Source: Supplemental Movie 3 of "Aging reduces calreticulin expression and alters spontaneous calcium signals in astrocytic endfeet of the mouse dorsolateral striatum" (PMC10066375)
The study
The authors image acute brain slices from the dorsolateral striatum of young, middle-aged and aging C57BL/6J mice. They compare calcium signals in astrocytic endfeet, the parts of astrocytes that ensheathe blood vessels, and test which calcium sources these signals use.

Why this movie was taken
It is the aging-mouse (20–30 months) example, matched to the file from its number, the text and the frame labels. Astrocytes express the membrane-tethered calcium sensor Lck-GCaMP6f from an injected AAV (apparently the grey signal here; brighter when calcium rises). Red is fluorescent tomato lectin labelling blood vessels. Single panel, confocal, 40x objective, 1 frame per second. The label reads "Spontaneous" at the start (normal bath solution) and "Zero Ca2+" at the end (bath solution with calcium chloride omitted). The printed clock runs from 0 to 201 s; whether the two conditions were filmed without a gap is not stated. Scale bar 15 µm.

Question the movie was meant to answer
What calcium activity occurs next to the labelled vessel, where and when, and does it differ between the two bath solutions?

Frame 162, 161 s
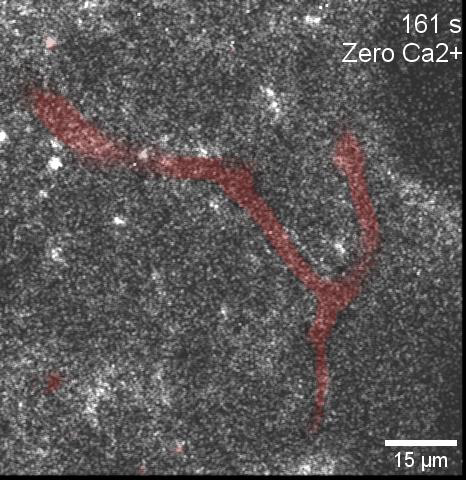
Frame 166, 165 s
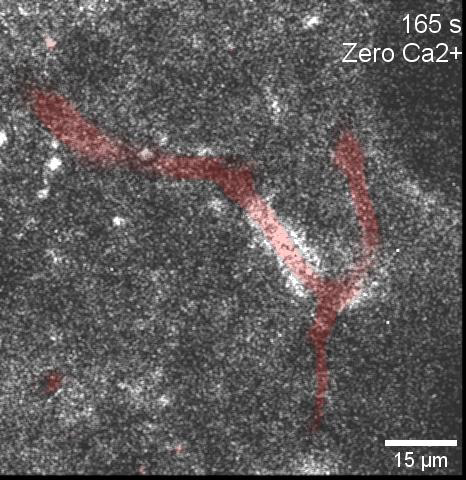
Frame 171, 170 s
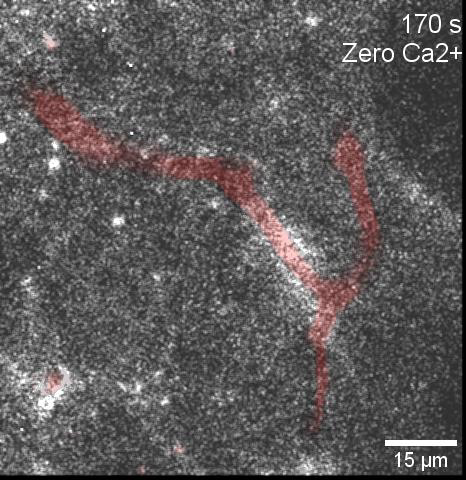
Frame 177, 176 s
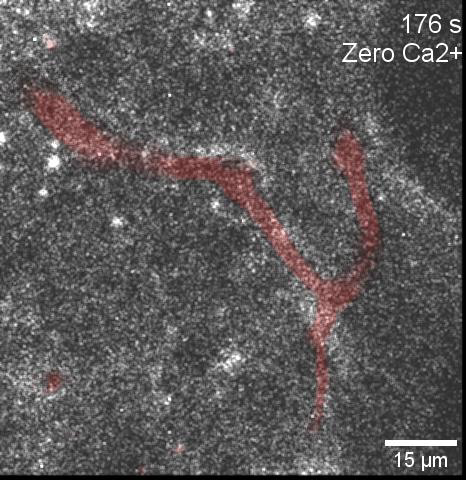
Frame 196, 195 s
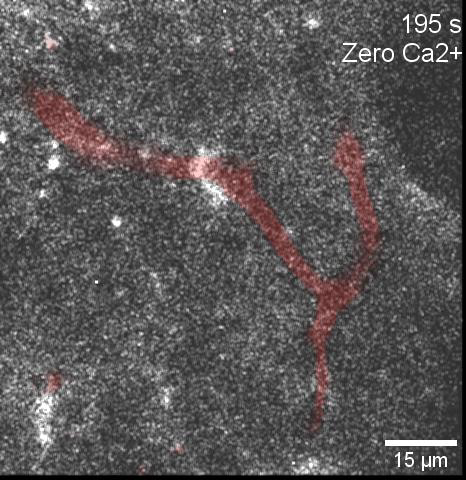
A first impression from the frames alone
The limb's only full zero-calcium transient looks at least as bright and wide as its normal-bath events. After at least 60 s without a full transient, the limb at 165–166 s shows strong signal over most of its length with broad flanks on both sides of the vessel, apparently wider than at 17, 46 or 79 s. Simple store depletion would predict weaker events. A rarer but full-sized event suggests that triggering or receptor recovery, rather than releasable calcium, limits frequency without bath calcium; a longer rest may even allow more loading. This complicates the notes' slow-refilling explanation. It is one event, and focus or display saturation could affect its apparent size.

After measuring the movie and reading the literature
Full-sized calcium event persists without bath calcium
In one slice from an old mouse, an astrocyte endfoot gave one full-strength calcium event in a bath without added calcium, as the paper already reports on average; its slightly larger look comes partly from a darker background and a neighbouring patch firing at the same moment.

Tests the idea needs but lacks come first: ER calcium was not measured, the limb gives only one zero-calcium event, and its rest is cut by a splice.

An astrocyte endfoot along the vessel limb fired at 18, 47 and 77 s in normal bath and once, at 165-166 s, in zero-calcium bath. From its own baseline the last event rises most: 54.9 grey levels beside the vessel against 47.9, 42.0 and 41.2. Its half-maximum area is 186 against 165-175 um2. So the observation stands, narrowly.

It is not unusually bright in absolute terms. Its peak of 142 lies inside the earlier 136-144 range, because resting signal fell from about 95 to 87. Area above a fixed brightness is ordinary. Part of the breadth is the neighbouring branch patch, whose half-rise came 0.6 s earlier. That patch is not a reliable trigger: its event at 114 s left the limb flat.

The record is cut between baths. A bend transient falls from 179 to 78 in one frame at clock 101, with an image shift. The limb, tissue and static spots dim at the cut, while plain background does not, so the lower baseline may be optical or biological. The rest was at least 61 s.

The bend helps: two of two zero-calcium events reached normal peak, about 66 s apart without a cut, against 31-35 s before, though its vessel pixels are clipped. Other results go against any general enlargement. The largest zero-calcium event was bigger in only 3 of 6 patches here and 0 of 5 in the middle-aged movie. After CPA, 6 of 8 patches in another aging slice fell silent.

A full-sized event argues against a markedly emptied store at that endfoot. It does not separate triggering from refilling, since waiting for a full store would also give rare, full events. The extra-loading idea is untested for the limb; pooled amplitude against interval gives rho 0.47, p=0.12, n=12.

The paper already reports unchanged amplitude and frequency in aging endfeet, and plots rarer, larger mitochondrial events in zero calcium (Fig. 8d). An astrocyte model predicts longer intervals with slightly larger spikes at low base calcium, and slices link low resting calcium to larger transients. Only an event-by-event size and interval analysis would be new, and one spliced movie cannot supply it.

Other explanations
Contributors overlap, so these do not sum to one.
1. Longer rest loads the store more (about 15%). Missing test, run now: without first-after-cut intervals, the duplicate branch patch and the cut bend event, rho 0.47, p=0.12, n=12; without the lower-left patch rho 0.86, p=0.014, n=7, driven by few points and mixed patches. Earlier unfiltered rho was 0.56, n=22. Not established. No uncut limb interval exists for event 4.
2. Optical or bleaching change across the cut inflating the rise (about 40% as contributor, 5% as whole). For: baseline step in limb, tissue and static spots. Against: a dimmer image would shrink, not enlarge, the rise; background barely stepped; the event is clear in unclipped pixels.
3. Recruitment by or with the branch patch (about 20% as contributor). For: half-rises 163.3 and 163.9 s. Against: branch led by ~8 s twice, a limb event at 47 s had none, and a branch event at 114 s produced no limb event (limb 80-83 throughout).
4. Slow refilling still sets the wait. Not excluded: waiting until the store is full also gives rare full events. The first reader's contrast between triggering and refilling does not follow from amplitude.
5. Residual calcium in the bath, acknowledged by the authors, allowing some entry and refilling. Not testable here.

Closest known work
PMC10066375 (source, opened): nearest. Same endfeet, sensor and bath; aging amplitude unchanged (Fig. 3d), and rarer, larger mitochondrial events in Fig. 8d. Left as new: only the event-by-event link of membrane event size, width and preceding interval, which this movie cannot establish.
PMC2917103 (opened, passages): stochastic model compared with cultured-astrocyte data; lower base-level calcium gives longer, irregular intervals and slightly larger simulated spikes, recovery about 20 s. Same pattern; differs in preparation.
PMC7068654 (opened, passages): lower resting calcium goes with larger astroglial transients, including without extracellular calcium. Same direction; hippocampus/cortex, no aged endfeet.
PMC12373179 (opened, passages): most interval-amplitude correlations in HEK293 cells are weak.
PMC3893197 (opened, passages): striatal astrocyte oscillations depend on stores.
PMC10754692 (abstract only): store calcium as slow adaptation and refractoriness.

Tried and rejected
Focus shift at the event: not seen. Saturation as the whole effect: rejected with flank pixels. Larger absolute brightness or width: not found overall, with one flank as an exception. A continuous 88 s rest since the 77 s event: rejected, the movie is spliced. Amplitude growing with interval: rho 0.47, p=0.12 after clean-up. Branch as necessary or sufficient trigger: rejected. General enlargement in zero Ca2+: rejected, 3 of 6 patches here and 0 of 5 in Movie 2. The first half-rise script failed and was fixed.

